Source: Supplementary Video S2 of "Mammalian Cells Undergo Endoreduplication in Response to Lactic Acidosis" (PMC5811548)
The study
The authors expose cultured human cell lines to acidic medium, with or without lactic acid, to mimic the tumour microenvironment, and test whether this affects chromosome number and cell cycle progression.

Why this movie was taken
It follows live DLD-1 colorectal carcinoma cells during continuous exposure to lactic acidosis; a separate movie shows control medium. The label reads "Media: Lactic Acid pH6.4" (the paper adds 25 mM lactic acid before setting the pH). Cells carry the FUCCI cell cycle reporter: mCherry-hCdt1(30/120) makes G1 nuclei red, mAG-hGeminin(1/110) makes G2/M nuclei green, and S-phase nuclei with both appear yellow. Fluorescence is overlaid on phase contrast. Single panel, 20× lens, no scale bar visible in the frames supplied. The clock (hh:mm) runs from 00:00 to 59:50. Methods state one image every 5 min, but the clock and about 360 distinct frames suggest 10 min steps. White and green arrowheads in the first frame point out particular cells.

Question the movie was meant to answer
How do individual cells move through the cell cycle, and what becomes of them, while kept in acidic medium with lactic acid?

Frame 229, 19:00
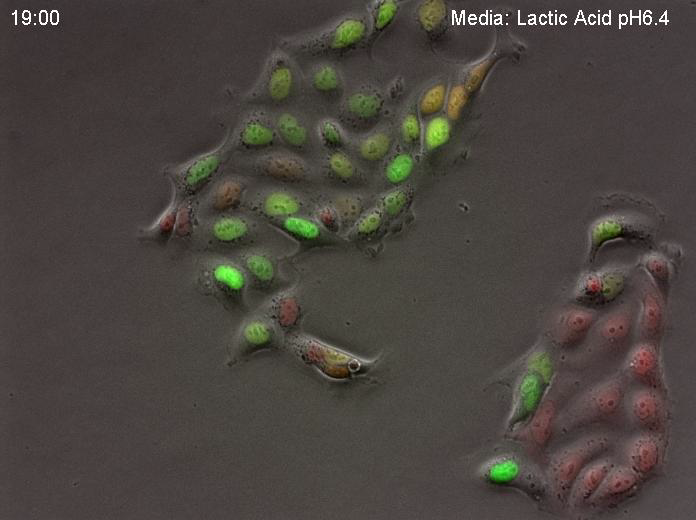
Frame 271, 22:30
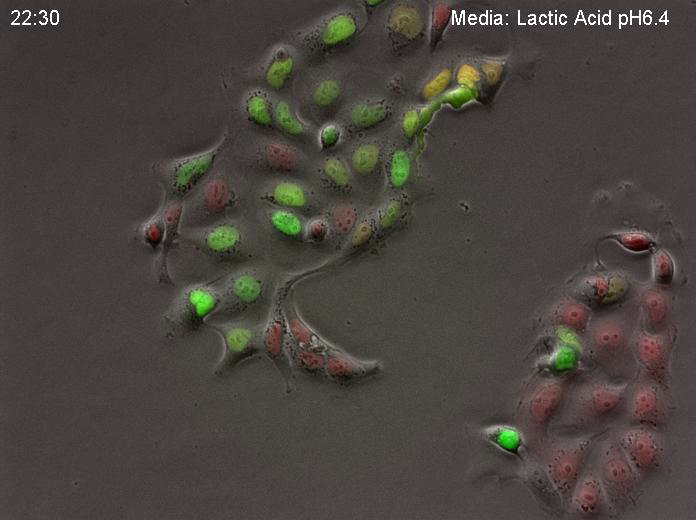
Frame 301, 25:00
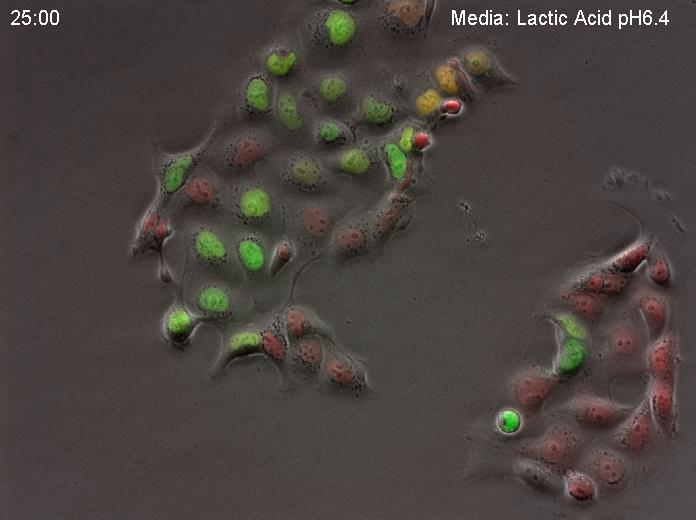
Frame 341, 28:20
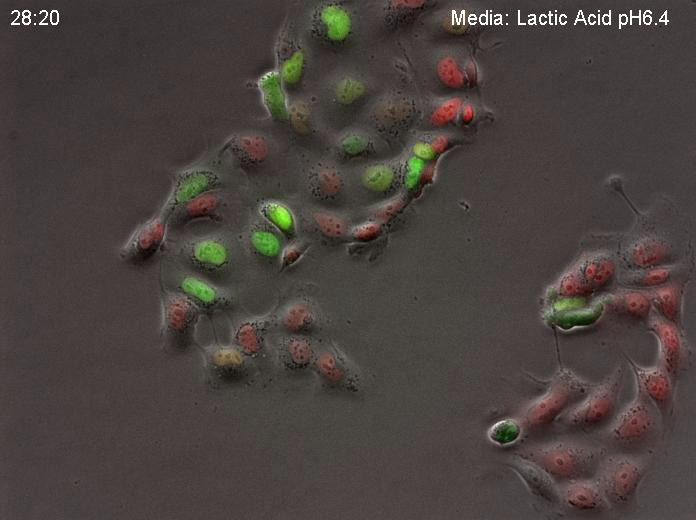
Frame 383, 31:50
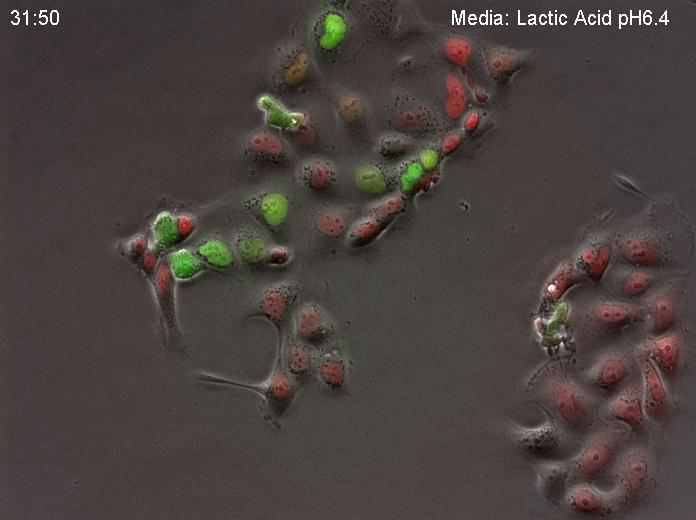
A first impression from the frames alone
The white-arrowhead cell may have divided into three, not two. Seen: at 24:00 two separate bright bodies with the same mixed reporter signal lie on this margin, one at the contorted mitotic cell and a short bar below it, on the far side of a cell with nuclear geminin. By 25:00-25:40 two small Cdt1-positive daughters lie above. The inner-margin row below seems to rise from three nuclei (one Cdt1-positive, two mixed; 22:10-22:30) to four Cdt1-positive bodies. The extra one appears where the bar was. The notes count two daughters. Inference: this could be a tripolar division, or a chromosome-bearing piece pinched off along the long process seen at 22:30. Either would make aneuploid progeny by a route distinct from mitotic bypass. A hidden cell coming into view, or a neighbour contracting briefly, could look the same.

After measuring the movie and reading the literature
Dividing cell sheds cytoplasm; third daughter not shown
One colon cancer cell dividing in acidic lactate medium squirmed along the colony edge and left two dim extra pieces besides its two bright daughters; the pieces behave like shed cytoplasm rather than extra daughters, and two dividing cells in normal medium also shed fragments.

The first reader suspected that the white-arrowhead cell divided into three. The extra body is real, but a third daughter is not shown. No DNA or spindle marker exists, so chromosome content cannot be tested directly.

The mother's nuclear envelope breaks down at 22:10. Instead of rounding, it squirms along the free edge with one process up and one down. The bar at 24:00 follows a lobe of the mother at 23:50, lies beyond a geminin-positive neighbour, becomes a strand and then a compact red body, L. No red nucleus occupied that site in sampled frames from 13:00 to 22:00. The reader missed a second dim body, U, left at the upper process and followed to about 40:20. Four Cdt1-positive bodies follow this one mitosis: two bright, two dim.

After nuclear breakdown both reporters fill the cytoplasm, so mixed colour does not show chromosomes. Red fills the outlines of U and L. Both dim as they spread while total red holds roughly steady: U in the S3 rendering, L in both renderings. That suits cytosol. D1 and D2 stay compact and bright. Against this, L's local red doubles after division, its total rises by about a third, it touches bright neighbours, and U's total drifts down in the main rendering.

U's green is gone by 23:30-23:40, about an hour before the main body at 24:40; a fixed-window re-test agrees. L leads by 10 min or less. Two fragments in the control lead by 5-10 min at most. So 1 of 4 fragments shows a long lead, and the idea that cut-off cytoplasm escapes the checkpoint early remains untested.

Shedding is not confined to acid. In S1, 2 of 3 followed mitoses left dim fragments, including the Fig 4a cell. Those two were chosen because they were contorted, so this is no frequency. S3 is the same field re-rendered.

The paper shows this cell in Fig 4b as a mother with two G1-arrested daughters and mentions no fragment; it reports tripolar mitosis only after release and no rise in aneuploidy. The nearest opened paper describes three to five daughters from confined HeLa mitoses (PMC3382600).

Conclusion: shed cytoplasm for both bodies (about 78%); chromatin in L (about 15%). The paper's count of two daughters probably stands. In this field, small red bodies beside a mitosis could be miscounted as G1 cells. FUCCI with an H2B marker would settle it.

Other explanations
1. Tripolar or multi-daughter division with chromatin in L (about 0.15). For: L's red rises after division; nuclear size; lasts at least 9 h. Against: the bar is already apart from the main body at 24:00, 30-40 min before the main body exits mitosis and splits (a hidden thread is not excluded); L is dimmer than D1 and D2, lobed, and dims as it spreads.
2. Hidden neighbour revealed or contracting (about 0.05). Against: no red margin nucleus at that site in sampled frames from 13:00; the bar has the mother's mixed colour and follows a lobe of the mother.
3. Process wholly retracted before division (about 0.02; the reader's own refutation). Against: L and U persist for hours.
4. Video artefact. Against: the bodies show in the phase-dominated blue channel and in two renderings. Chroma compression does limit colour ratios at weak signal.
5. Dead-cell debris. U is rough and dark at 23:20-24:10, but later smooths, flattens and re-rounds.

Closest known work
- PMC3382600 (opened in passages), nearest: HeLa confined between plates divide into 3-5 daughters, some with unequal cytoplasm, some re-fusing. Same: extra bodies from a mis-shaped mitosis, DNA content not measured. Differs: imposed confinement, no FUCCI, bodies called daughters. Left as new: FUCCI-labelled shed pieces in this system and the early geminin loss of one piece.
- PMC6721694 (not opened, abstract): heat stress and multipolar divisions.
- PMC7423972 (not opened, abstract): limited rounding causes spindle and division defects.
- PMC6602339 (not opened, abstract): states that checkpoint complexes diffuse through the mammalian mitotic cytoplasm.
- PMC5192424 (searched inside; no matching passage).

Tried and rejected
- S1 fragment timing from small circles: withdrawn, some circles held no signal. Redone with fixed windows every 5 min: fragment B green gone at 15:50 (main 27), fragment A at 16:30 (main about 51 by window, neighbour-contaminated; 3 by circle at one spot). No long lead.
- S3 as an independent replicate: rejected, same field.
- S4 tripolar mitosis as a positive control for a true three-way division: viewed, not resolved, so not used.
- Green-arrowhead division at 41:00: crop did not isolate it.
- Failed sheet, missing even frame, redone.
- Searches for anucleate mitotic fragments and early checkpoint release: no direct match.

